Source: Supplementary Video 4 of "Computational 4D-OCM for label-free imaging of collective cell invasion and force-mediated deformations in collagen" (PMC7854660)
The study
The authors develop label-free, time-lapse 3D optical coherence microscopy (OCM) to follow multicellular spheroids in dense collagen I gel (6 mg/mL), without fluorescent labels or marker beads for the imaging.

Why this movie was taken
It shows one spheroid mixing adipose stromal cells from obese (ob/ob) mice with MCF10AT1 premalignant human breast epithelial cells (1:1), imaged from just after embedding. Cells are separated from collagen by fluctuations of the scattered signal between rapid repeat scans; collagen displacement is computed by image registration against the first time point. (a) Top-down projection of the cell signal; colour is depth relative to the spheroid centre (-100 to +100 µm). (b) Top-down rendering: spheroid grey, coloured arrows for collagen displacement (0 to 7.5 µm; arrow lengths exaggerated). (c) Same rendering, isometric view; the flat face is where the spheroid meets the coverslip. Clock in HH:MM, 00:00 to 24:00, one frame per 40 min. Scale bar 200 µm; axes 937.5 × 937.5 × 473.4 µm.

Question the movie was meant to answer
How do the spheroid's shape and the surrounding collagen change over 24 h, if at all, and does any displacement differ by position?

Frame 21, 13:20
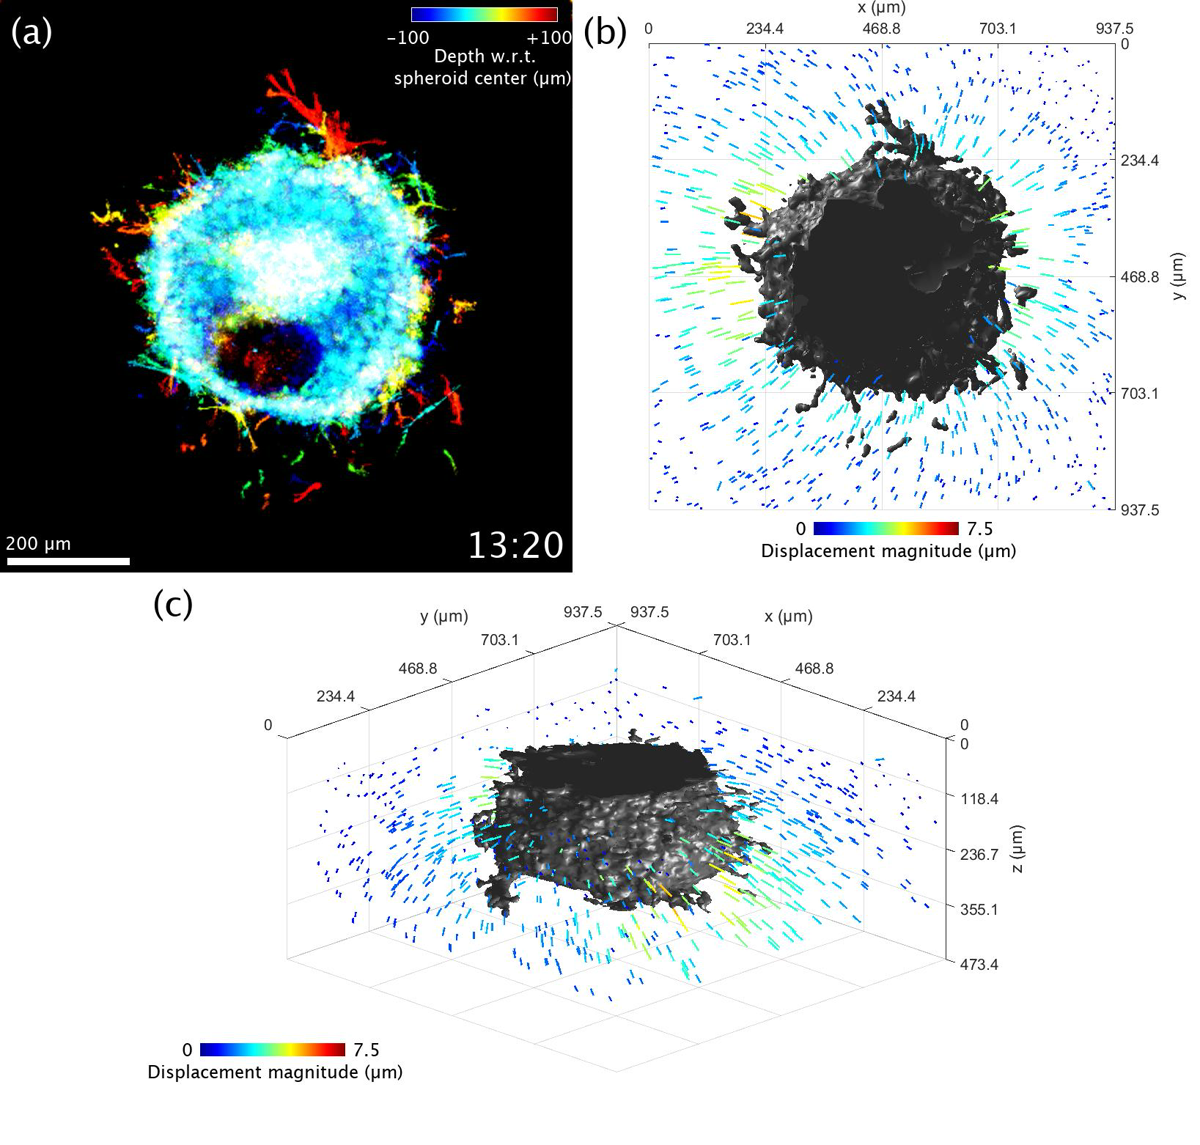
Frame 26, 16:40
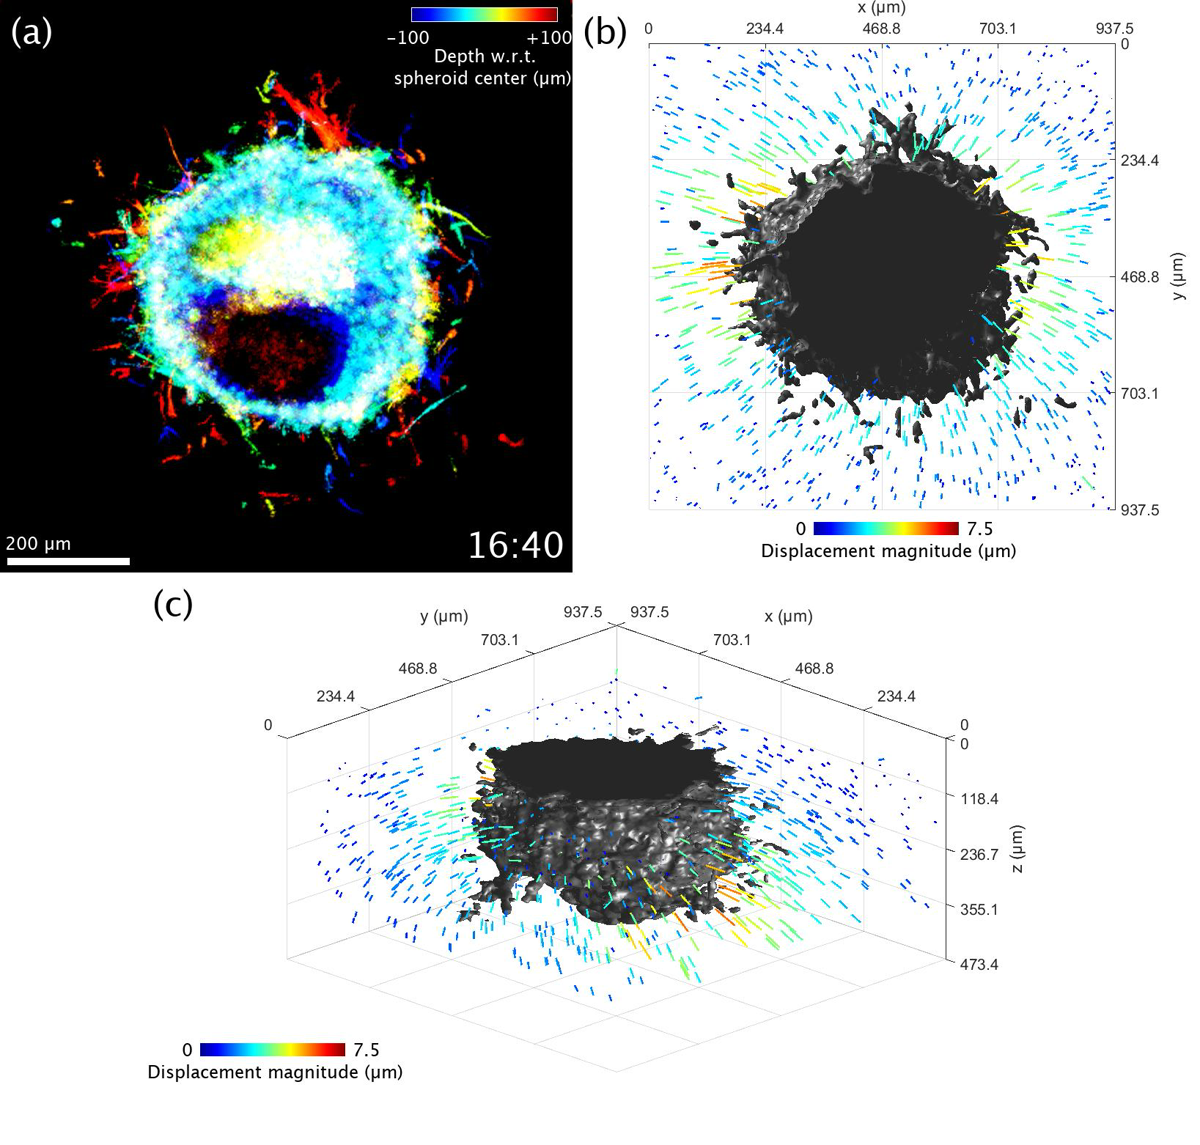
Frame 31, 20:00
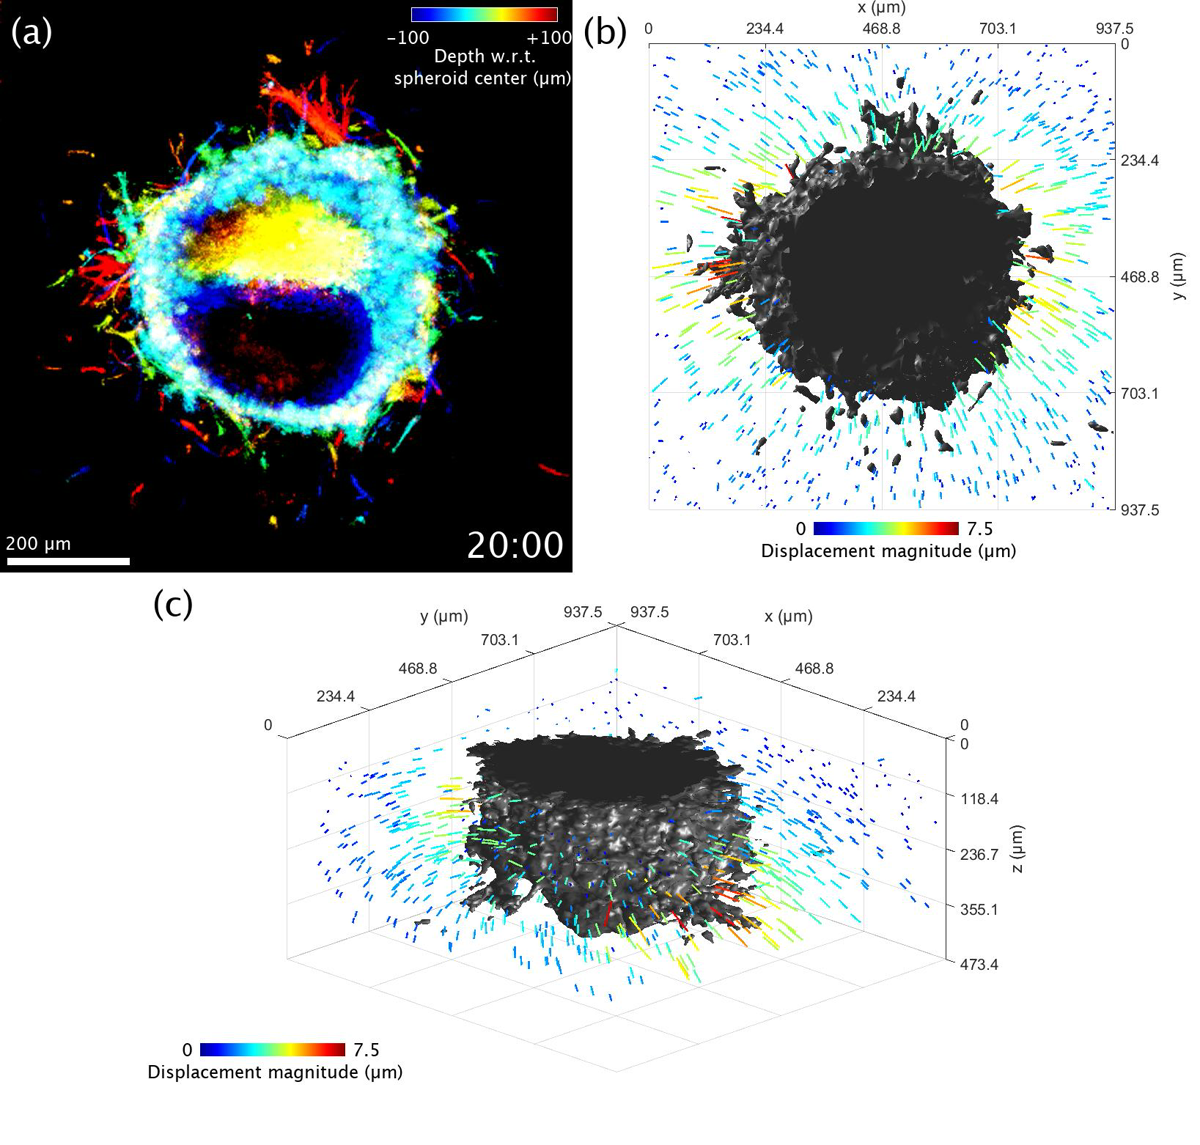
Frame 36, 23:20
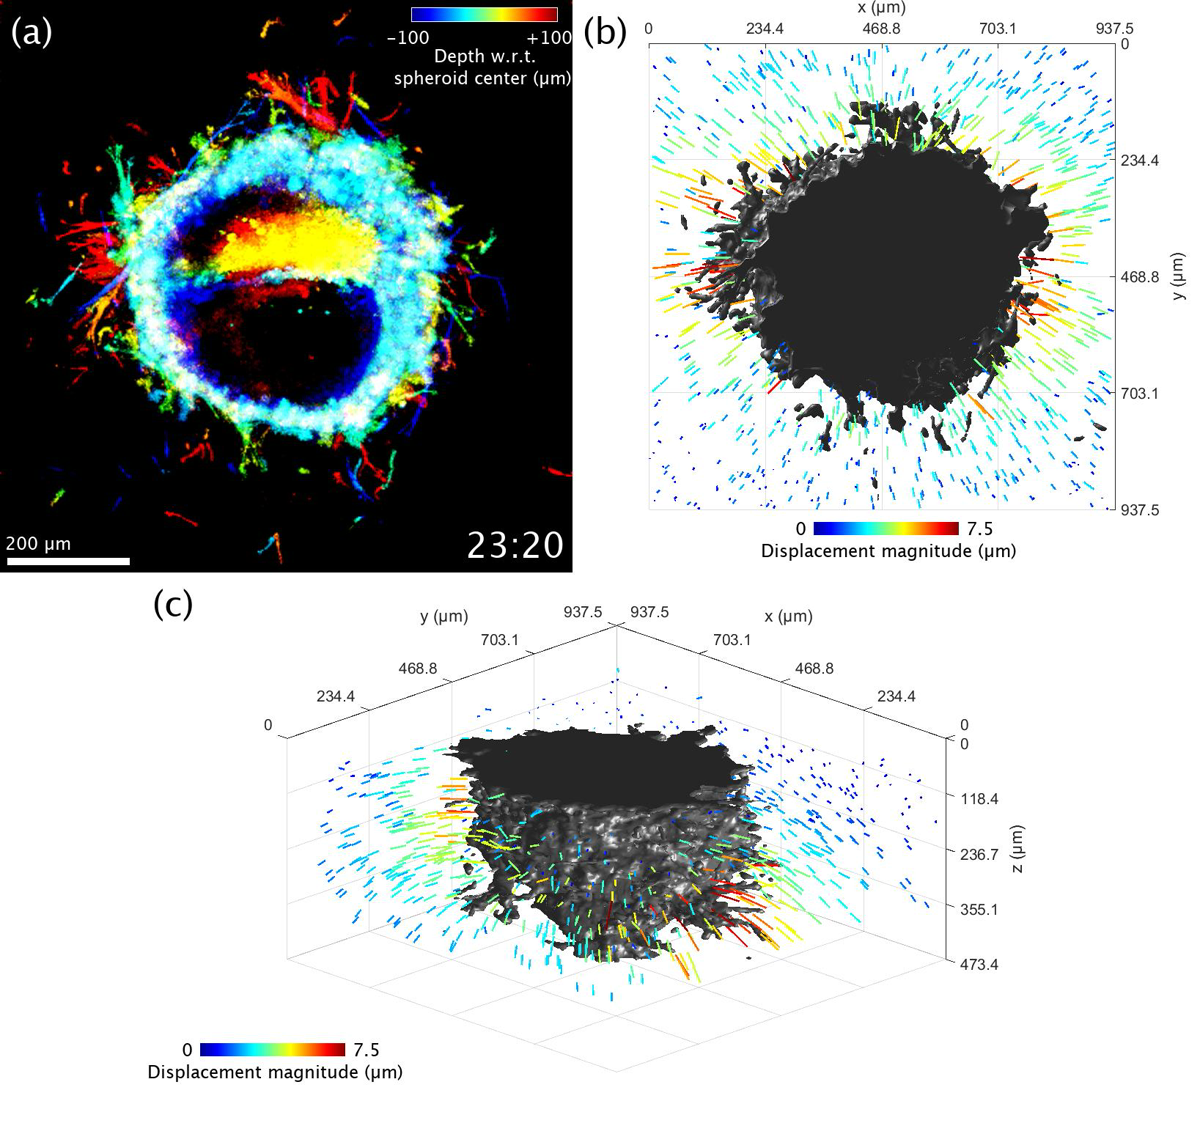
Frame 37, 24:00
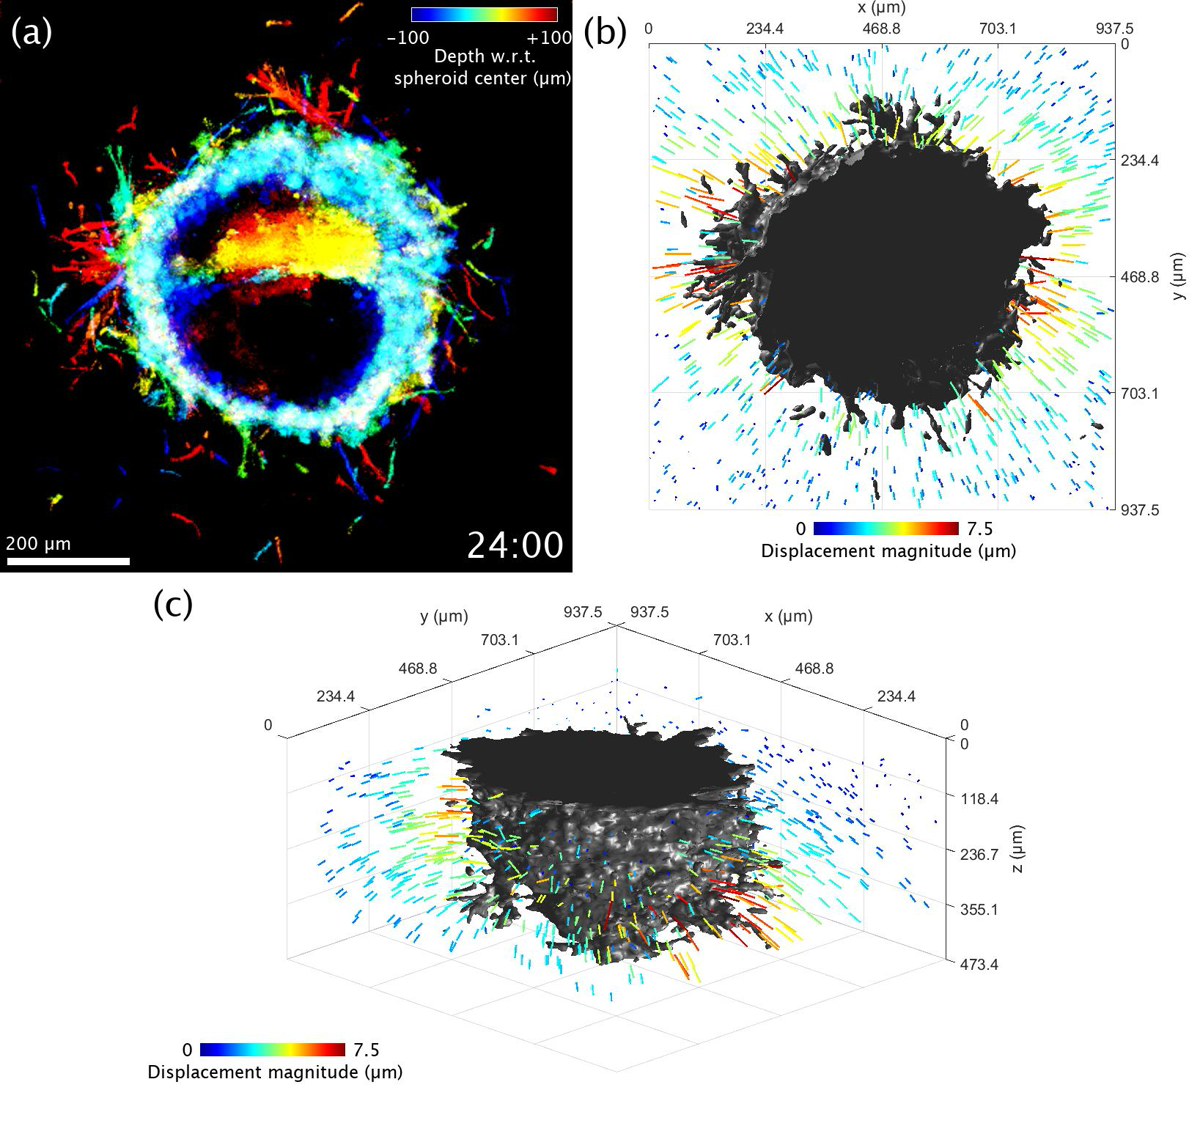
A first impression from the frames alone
The surviving internal band lines up with the main pulling axis. Frames: the strongest late collagen displacement lies at two opposite flanks, at about the level of the active band that spans the interior, and the band runs roughly along the line joining them. Gel on the flank beside the first hollow moves less. Established: tissue under tension can align and hold load-bearing cell bands. Inference: the band could be a tensile bridge linking opposite pulling flanks, or its shape could be set by tension. The band also parallels an image axis, so a scan-axis bias in both motion contrast and registration must be excluded.

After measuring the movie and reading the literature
Detaching core happens to parallel pulled gel flanks
In one cell spheroid, the cell mass left between two growing cavities runs roughly parallel to the direction of strongest gel pulling, but that pulling direction was there before the mass became elongated and held when most of the mass's left end disappeared from view, so the mass is more likely a detaching core than a load-bearing bridge.

What would settle this, rotating the sample, cutting the band and measuring more spheroids, cannot be done here. Everything on alignment rests on 1 of 1 spheroid.

The observation holds. Reading micrometres from arrow colours, the gel shows a two-fold pattern whose axis stays 6-11° off horizontal in 12 of 12 frames from 26 to 37, 0.8-0.9 µm strong on a mean of about 3 µm, well beyond shuffled data. The cell mass between the hollows lies at -6° to +4°. By 24:00 the flank beside the first hollow moves 2.5 µm and the two strong flanks 4.3 µm. Agreement in level is loose: the strongest right-hand arrows average about 100 µm below the mass, yet a fitted peak includes its level. Two random axes would agree within 12° about one time in eight.

The tensile-bridge reading is not supported. The two-fold axis is already significant at 07:20, on its final line, while the core becomes elongated only at about 12:00-13:20. From frames 32 to 37 the left end of the mass goes dark at mid-band, leaving a thin strand, but the left sector holds at 4.1-4.35 µm and the axis does not turn.

Several results count the other way. The site of the first hollow dims from about 02:00-03:20, before the two-fold axis is measurable, so I do not claim that pulling came before the hollow. The two-fold strength more than doubles while the core elongates. At band height the left flank falls from 5.1 to 3.9 µm over the last three frames, with errors near 0.5 µm, which might be relaxation or noise. Remodelled gel may not recoil at all.

The simpler account is a core leaving its shell. The mass turns from cyan to yellow, a deeper level. In the one other co-culture a core separates, hangs from one side and disappears from view, and the authors describe that detachment. That movie forms a crescent cavity, not a band. Extending it to this spheroid is inference.

Scanner bias is unlikely, as the anisotropy is not a fixed share of displacement, arrow tilts do not fit a stretched axis, and the authors' x and y recoveries agree, but it is not excluded. Shell thickness tracks displacement only late.

Figure 4 prints the 24:00 frame and the text notes position-dependent contraction. Asymmetric gel deformation around spheroids is known. New here are only the angle and timing in one spheroid; the cause of the alignment is untested.

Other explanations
1. Tensile bridge (0.10). For: parallel within about 12°; right flank rises 2.14 to 3.52 µm, frames 16-26, as the core elongates; fitted right peak height includes the band; late arrow lines converge at y 350-393 µm, nearer the core than the spheroid centre; possible last-frame fall at the left. Against: axis present before the elongated band; left sector as a whole holds when the left end darkens; 0 of 1 other co-culture forms a band. The convergence point wanders from (652,466) to (468,374), so it is weak evidence.

2. Common early asymmetry setting both pulling and cavity position (0.12). For: left-sided pulling (03:20) and dimming at the hollow site (about 02:00-03:20) are near-simultaneous. Against: early pulling points left, while the hollow lies below; one spheroid.

3. Scanner or registration bias in the two-fold pattern (0.04). For: axis only 6-11° from x. Against: two-fold/mean ratio rises from about 0.1 to 0.28; early axes wander; diagonal arrow tilts lack the sign pattern of a stretched x; authors' x and y recovery almost identical. Not excluded without rotation.

4. Shell thickness drives displacement (0.04). For: rho 0.58, 0.62, 0.65 at frames 31, 34, 37 (12 autocorrelated sectors, p 0.05-0.02). Against: -0.08, 0.40, 0.34 at frames 16, 21, 26. Protrusion area does not predict it: -0.60 at frame 16, 0.24 at frame 37.

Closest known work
Nearest: PMC7854660 (source, opened): position-dependent gel contraction and core detachment in co-culture, this very frame as Figure 4. What is left as new is only the measured angle between band and displacement axis, and its timing, in one spheroid.
PMC7192581 (opened by passages): asymmetric deformation around spheroids and tumoroids, analysed in 5° sectors. Same: directional heterogeneity. Differs: no cavity or internal band in the passages read.
PMC4791242 (opened by passages): anisotropic contractile stresses by fibrosarcoma spheroids and core-to-edge change of cell shape; no core-shell split in the passages read.
PMC11069407 (opened by passages): gel drawn in whether the spheroid shrinks or expands; no internal band in the passages read.
PMC10585335 (opened, a check, one passage): stromal cells change spheroid-driven gel deformation; nothing on a detached core found by the words searched.
Other hits: titles and openings only.

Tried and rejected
My first version said the pulling axis preceded any hollow; a direct brightness test at the hollow site came out against this and the claim is withdrawn. It also quoted a wrong colour value for the band's left end at frame 26; the measured one is 89/174/89. X-gain bias tested by arrow tilt and two-fold/mean ratio, not matched. Protrusion area as driver, no positive link. Hollow weakens the flank above it: the bottom fits, but the top flank speeds up (2.42 to 3.29 µm) as the second hollow opens. Convergence point, unstable. Depth of hot arrows from panels b and c: 13 left arrows at 24:00, median z 270 µm, only 2 right ones, axes read by eye, so undecided. First colour-bar search failed, fixed in a check.

